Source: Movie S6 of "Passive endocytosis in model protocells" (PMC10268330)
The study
The authors make giant unilamellar vesicles from oleic acid/oleate as models of primitive cells. They test, by experiment and simulation, how the vesicles respond when their volume and membrane area are changed. Extra salt outside (hyperosmotic shock) draws water out; added oleate micelles supply new membrane material. There are no living cells.

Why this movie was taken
It is one of a set (Movies S3–S8) filming vesicles live under both stimuli together. Vesicles contain 1 mM HPTS, a water-soluble, membrane-impermeable dye (green), which marks their watery interior; the membrane is not labelled. They were diluted tenfold into dye-free buffer (50 mM Na-bicine, pH 8.45, 200 mM glucose) and settled on the chamber bottom. Then 2 µL of 500 mM Na-bicine with 25 mM oleate micelles was pipetted into the 150 µL well, near the vesicles, so the local dose may vary. Single panel, epifluorescence, described as real time; frame interval and moment of addition are not stated. Field 111 × 111 µm; no printed clock or scale bar.

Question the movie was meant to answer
Does vesicle shape or internal appearance change after the combined stimulus, and if so, how and how fast?

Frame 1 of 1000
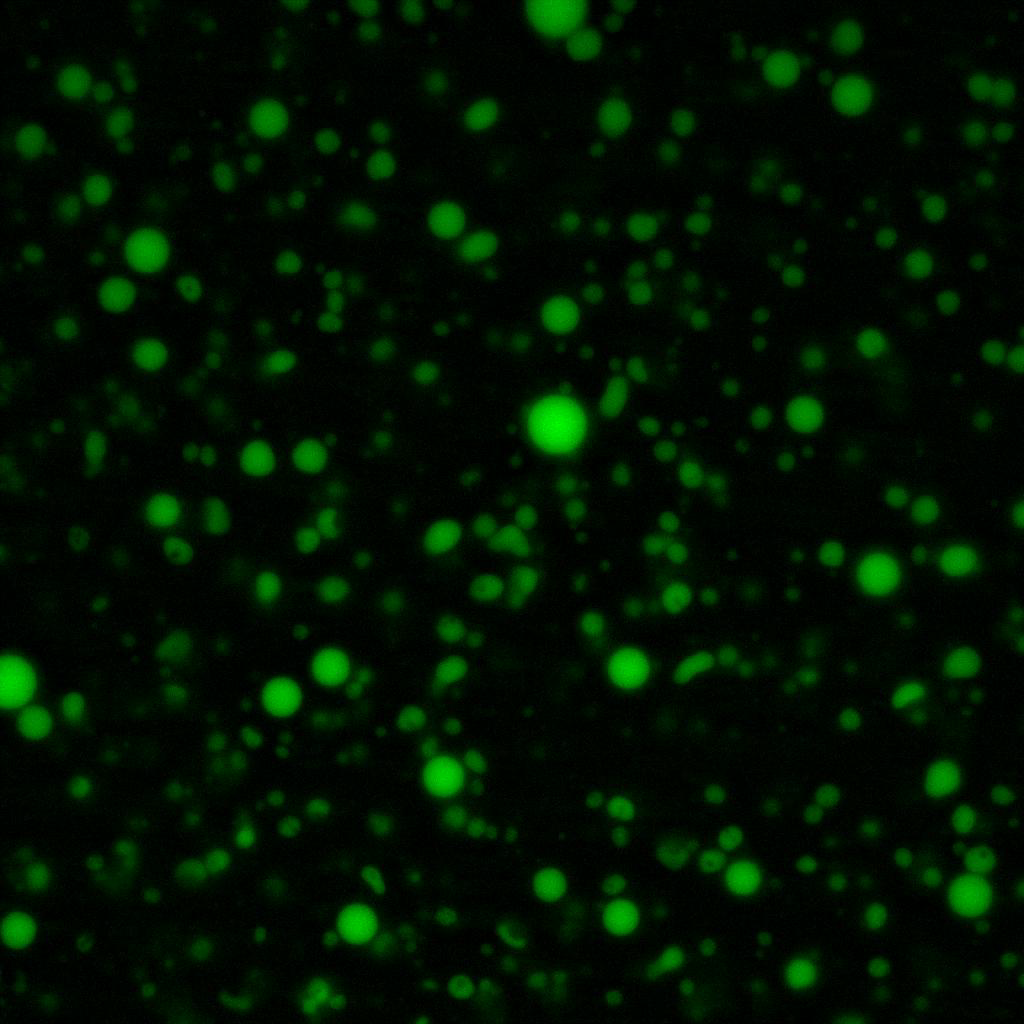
Each protocell here is a sac of oleic acid and oleate enclosing buffer with HPTS. Near pH 8.5 the protonated and ionised forms pair by hydrogen bonding, which stabilises the bilayer. From other work, fatty acid membranes pass water quickly and exchange single oleate molecules with their surroundings, but hold back a charged dye like HPTS. Volume is therefore set by osmosis and area by lipid supply. The added drop pushes on both: salt draws water out while micelles feed the membrane, so area should come to exceed what a sphere of that volume needs, and the surplus must go into bending, folding or budding.

At this moment the membranes are sealed, since HPTS fills the lumens against a dark medium. The largest vesicles, up to about 6 µm across, are round and evenly filled, so they have little visible spare area. Their greater brightness mostly reflects a deeper column of dye in epifluorescence, not necessarily a higher concentration. Many small and mid-sized ones are oval, bean-shaped, rod-like or notched, so they already carry excess membrane, and a few contain dark spots, probably dye-free inner compartments or infoldings. Deformation is common enough that the stimulus has probably begun to act: a companion movie of this set (S7) opens with round, evenly filled mid-sized sacs. Some variants could still predate it, because the moment of addition is not stated.

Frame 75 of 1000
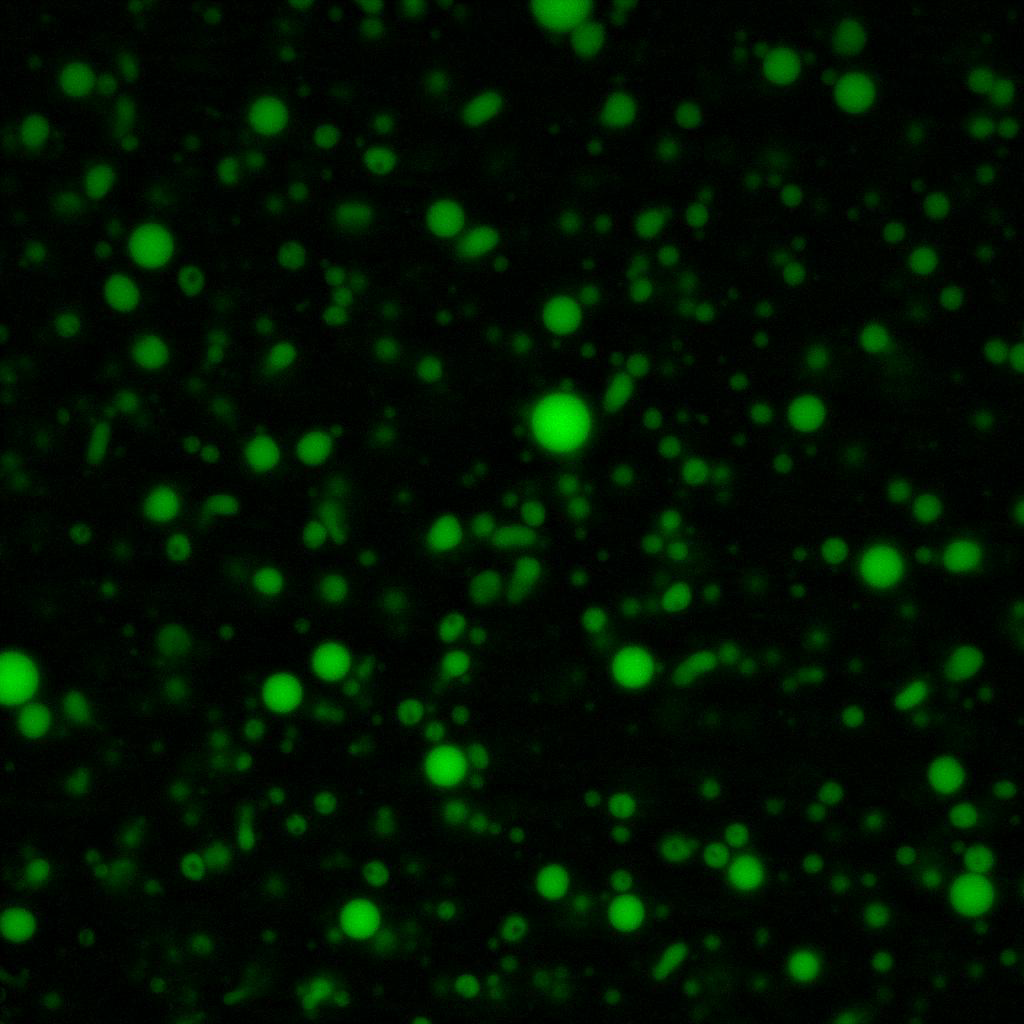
The protocells below the largest size are carrying surplus membrane and changing shape with it, while the largest stay round and narrow by well under 1%, so any water loss is still too slight to show in them. An oval sac near the upper edge lengthens and thins, from about 3.8 × 2.9 to 4.5 × 2.7 µm, as expected when area outruns volume. The bent rod beside the large round sac below centre stays a bar more than 5 µm long throughout. In the central cluster, one sac spreads into a broad, dimmer patch, which fits flattening into a disc, since the dye column seen through it becomes thinner.

The smallest sacs run ahead: many are already rounder and slightly shorter, and several now show a dim centre inside a rim of HPTS, as a disc or cup would when its thin middle faces the viewer. In fatty acid vesicles of decanoate, a related sequence from elongated sac to disc to cup to sphere was reported after alkali was injected nearby [PMC9224789], so these may be stages of one pathway. Tumbling could still explain individual switches between crescent and ring. The lumens stay bright against dark medium, with no sign of widespread rupture.

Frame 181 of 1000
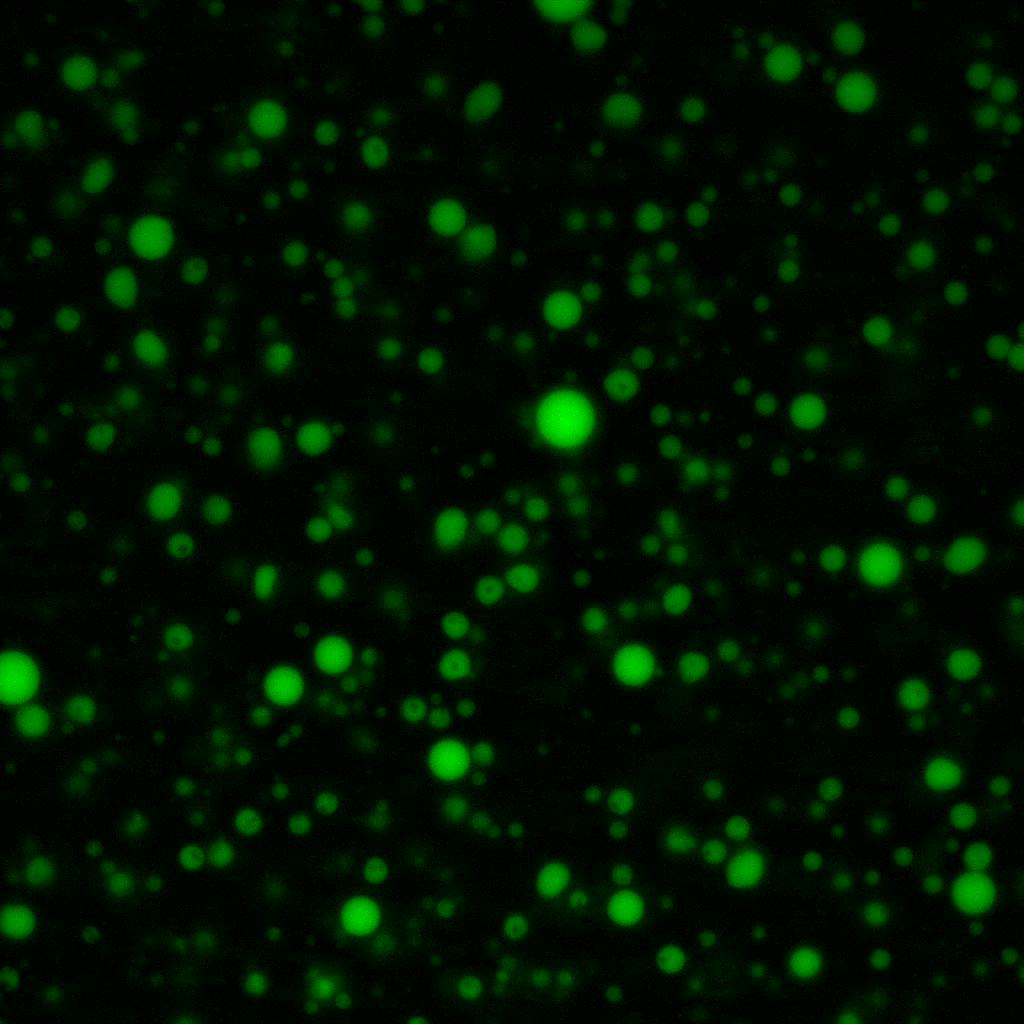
The small and mid-sized protocells are passing through their main reshaping: elongated sacs widen into dim discs, then contract into compact, brighter sacs with a dark centre, one after another and each within tens of frames. The bent rod beside the large round sac below centre goes from a bar more than 5 µm long to a ring-like sac about 3.6 × 3.1 µm by frame 121. The rod beside the largest central sac follows later, shortening from about 4.5 to 3.6 µm, and several sacs of the central cluster do the same.

Mere turning of rigid discs cannot explain this, because a face-on disc would be as wide as its edge-on length, and these end clearly narrower. The likelier process is a flattened sac curling into a cup: the rim closes around outside medium, leaving a dye-poor centre while the outer outline shrinks. Integrated HPTS in well-isolated sacs changes little, so they are reshaping rather than leaking. The label cannot show whether any cup has sealed.

Larger mid-sized protocells lag. Several that were nearly round are now oval, and a few have spread and dimmed, so they are only now flattening. Water loss, oleate uptake or both could supply that surplus. The largest remain round and have narrowed by only about 1%, near the limit of measurement. I see no clear division.

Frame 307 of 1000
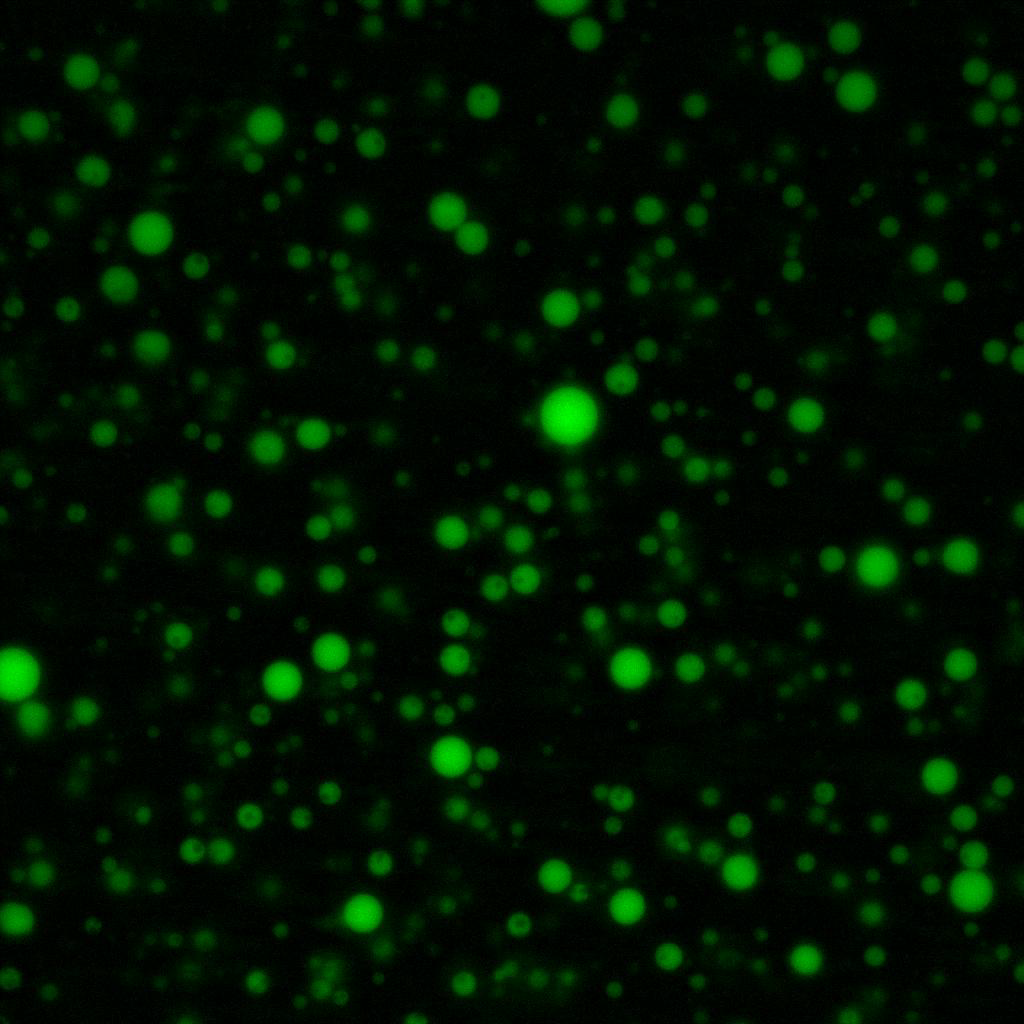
The larger mid-sized protocells now go through the reshaping that smaller ones have completed, and their spare membrane is probably going inward. An oval sac near the upper edge broadens into a dim disc about 4 µm across by frame 211, shows a small dark centre by about frame 231, and then shrinks to a brighter, nearly round sac about 3.6 µm wide. Other ovals shorten along their long axis as they round.

Beside the central cluster, one sac goes from oval to round and then shows a small dark spot, while in its ringed neighbour the dark centre narrows and moves off centre without vanishing. The lower sac of the column beneath does the same. These fit a cup whose mouth narrows around outside medium, storing membrane within a round outline. The label can't show whether any cup has sealed, and where a centre fills in, a dimple may instead have relaxed as water re-entered. Against general re-swelling, the largest protocells do not widen while their neighbours round up; they stay about 1–2% narrower than at the start.

The largest protocells stay round, with no clear outward budding or rupture.

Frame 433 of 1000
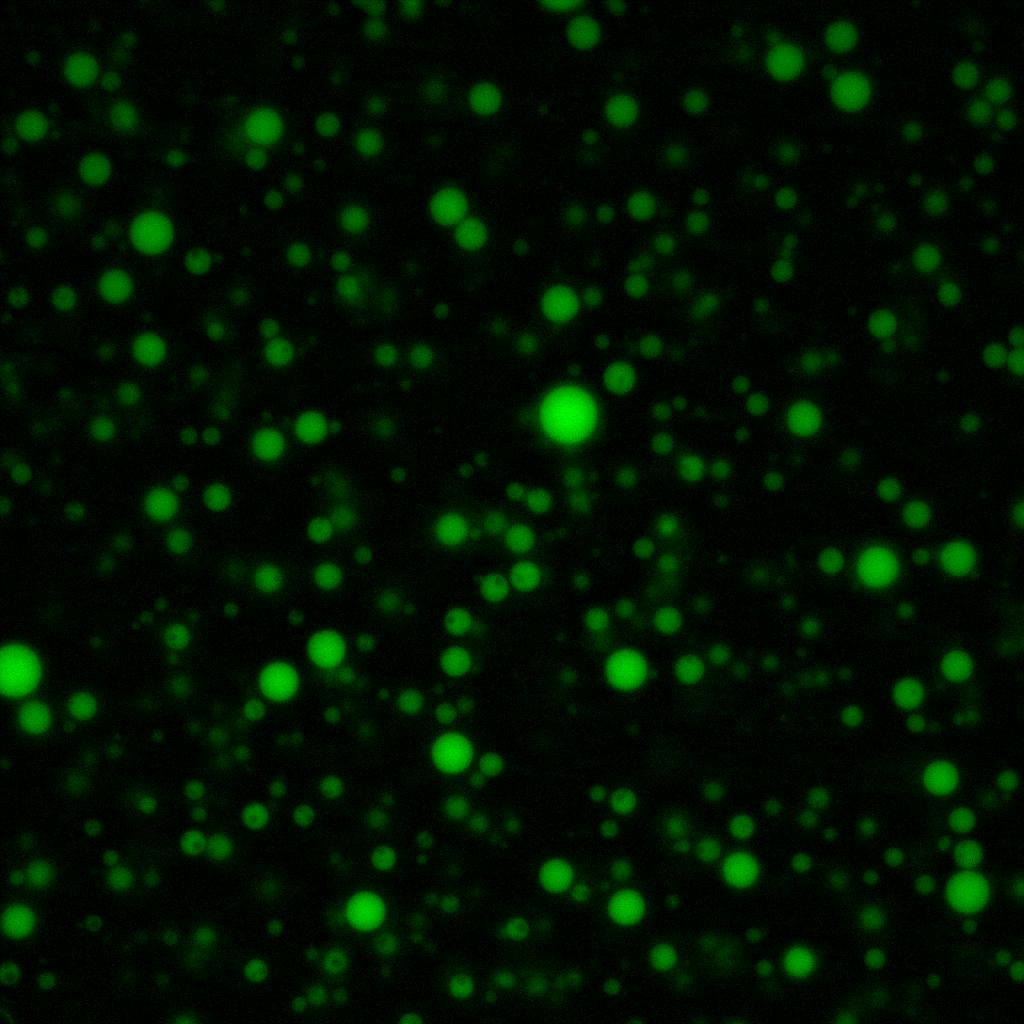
Most protocells have finished rounding, and the system has moved into a slower phase in which spare membrane seems to be stored inside round sacs. The few mid-sized sacs that were still slightly oval are now near-circular, their long axes shortening by only a few per cent, while the largest keep their diameters.

Small dark spots persist in many small and mid-sized sacs, sometimes shifting within an unchanged round outline. In the column below the central cluster, the upper sac keeps its spot throughout as it changes position, and both members of the touching pair above it keep theirs, off centre. A shallow dimple opening back out should fade, so these lasting spots favour deep, narrow-necked pockets or sealed inner vesicles filled with dye-poor outside medium. Bending energy could drive this, since a nearly closed pocket lets a sac with excess area stay spherical outside. Spots that faded, as in the lower sac of the column, may have relaxed or moved out of focus. HPTS remains inside, and I see no clear division.

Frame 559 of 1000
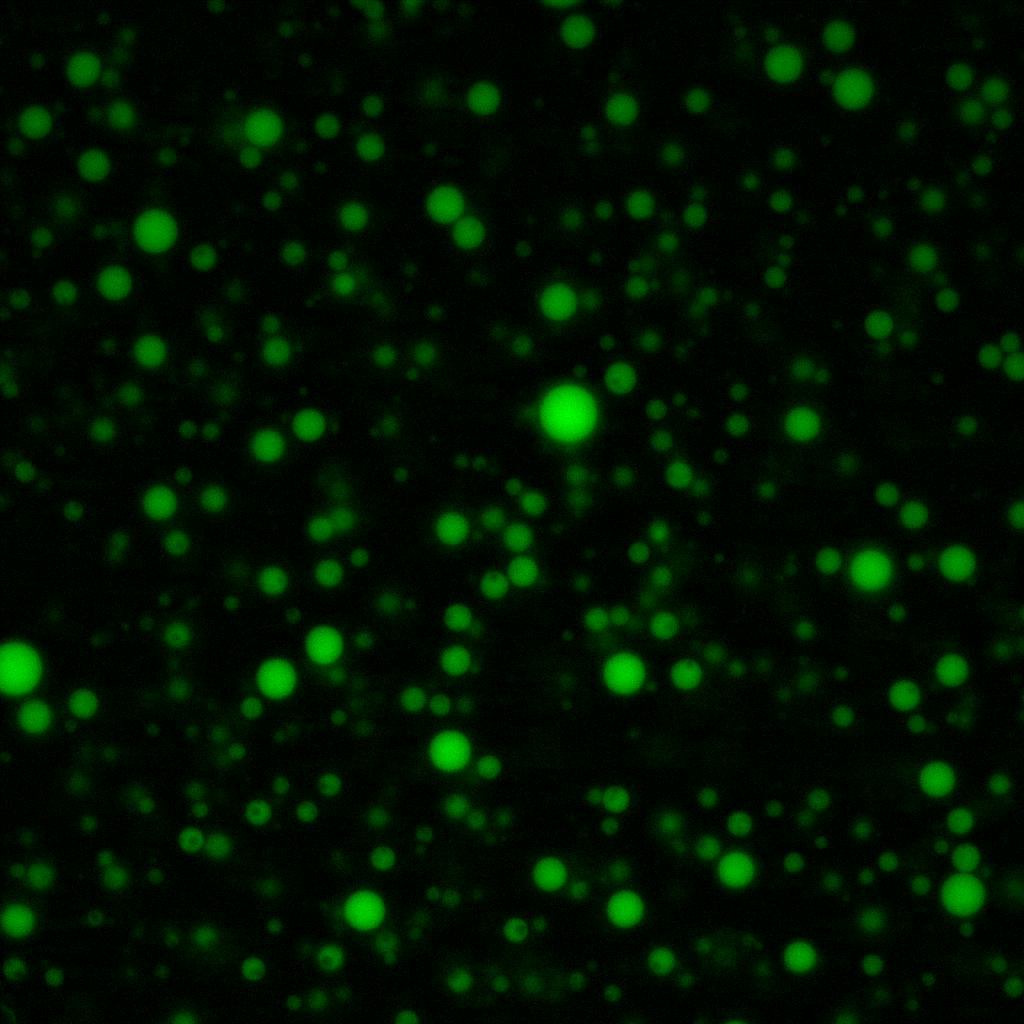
The protocells are close to a mechanical steady state: round outlines persist, the largest keep their diameters, and no new wave of flattening or rounding appears. Water exchange and lipid uptake have probably slowed to the point where any remaining change in volume or area is too small to see.

What still moves is inside. The mid-sized sac beside the large round one below centre, almost evenly filled before, develops a dark spot near its edge after about frame 500, with the spot shifting within an unchanged outline. This is the sac that began as a bent rod and briefly showed a dark centre as it contracted. Because no new oval or cupped stage precedes the spot now, a pocket or inner vesicle made then has probably moved into view, rather than a new infolding forming. Spots also persist in the sac just beside the largest central vesicle and in several small ones, while a few others fade. This mobility fits inner vesicles diffusing in the lumen, but a tethered pocket in a rotating sac would look similar. HPTS stays enclosed, and I see no division.

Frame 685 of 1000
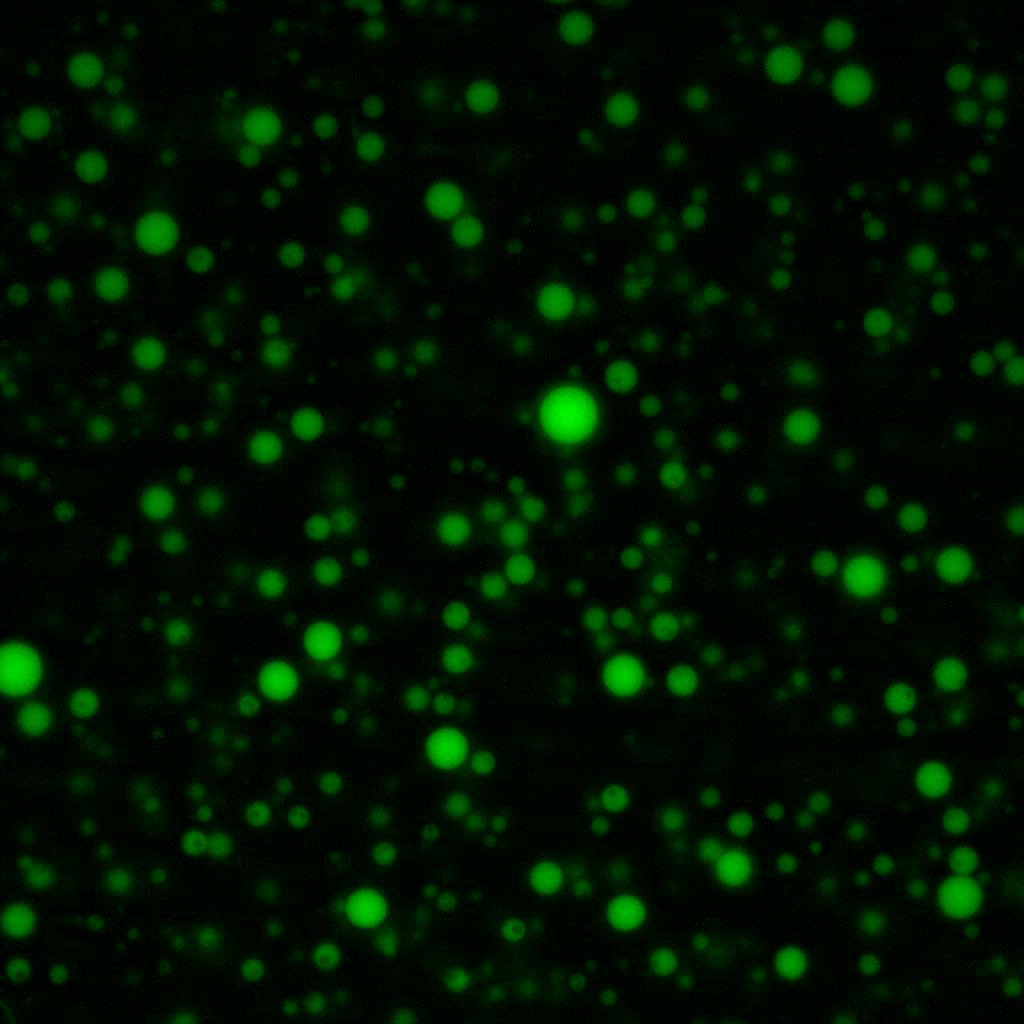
The protocells hold their steady state: outlines stay round, the largest keep their diameters, and HPTS stays inside, so any remaining water flux or oleate uptake is too slow to see.

The internal pockets or vesicles remain mobile. The mid-sized sac beside the large round one below centre, whose spot appeared last interval, carries it near its edge for several tens of frames, then shows only faint mottling, with no change in outline. The sac beside the largest central vesicle keeps its spot, and a few small sacs lose or gain one. This supports my reading that inner structures drift or turn through the focal plane, so a fading spot alone is weak evidence that a dimple has relaxed. Release of a pocket's contents outward can't be excluded.

Neighbouring sacs jostle, probably by Brownian motion, and several pairs stay in contact without merging. I see no division; the surplus membrane probably remains stored inside.

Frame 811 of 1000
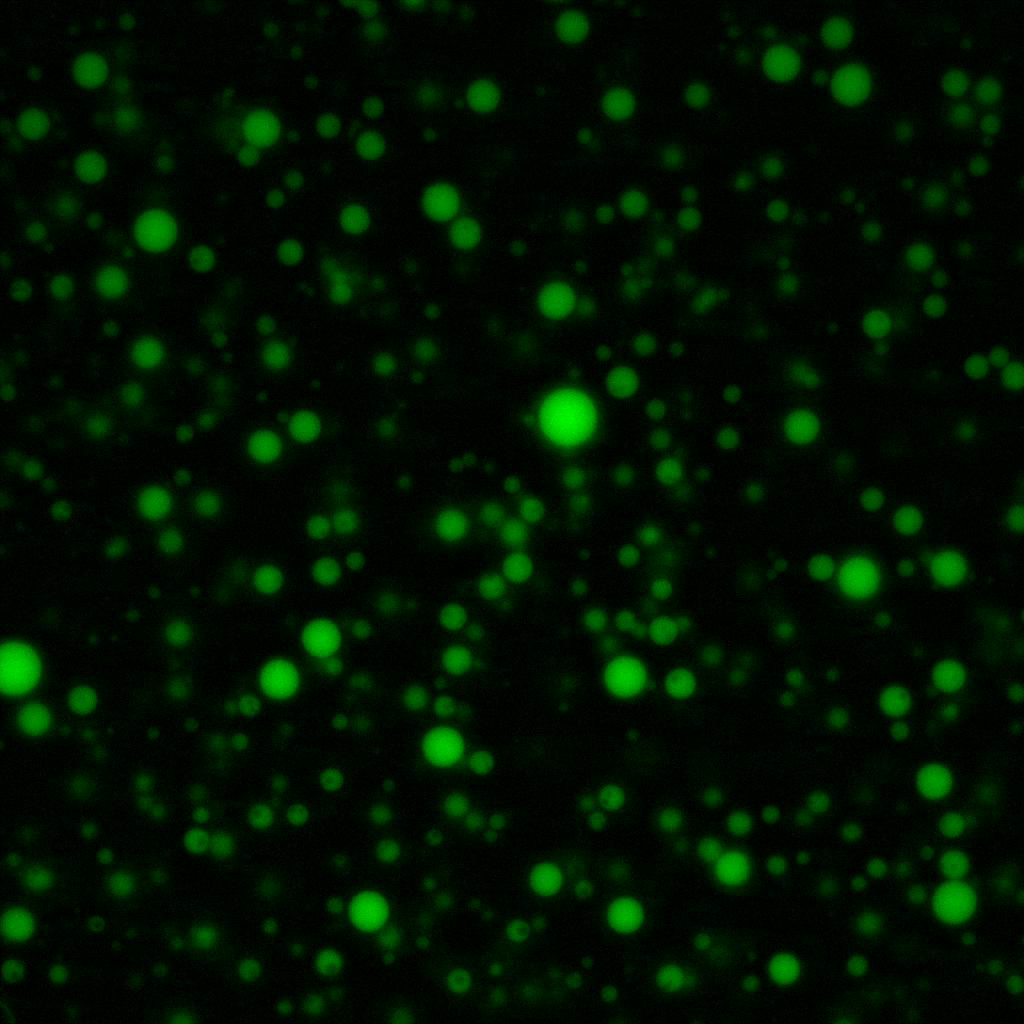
The protocells remain in mechanical steady state, with round outlines, steady diameters in the largest and enclosed HPTS, while their internal structures keep moving. The mid-sized sac touching the large one at the lower right carries a faint off-centre mark from the start of the interval, which strengthens and moves toward the middle until the sac reads as a dim-centred ring. The sac stays round and the pair stays separate. No oval or cupped stage comes first, so an existing dye-poor pocket or inner vesicle is probably changing position.

The sac beside the large round one below centre, nearly even at first, regains an off-centre dark spot from about frame 705 and keeps it. Its return at unchanged width shows that a faded spot need not mean a lost pocket. A small sac near the lower edge similarly changes from blurred to a clear ring around a dark centre, probably by moving into focus. Conversely, the sac beside the largest central vesicle, which had kept its spot for several intervals, now looks almost evenly filled at unchanged width. That could mean the structure drifted out of focus, or a pocket reopened and relaxed; HPTS in the lumen can't separate these. I see no division or fusion.

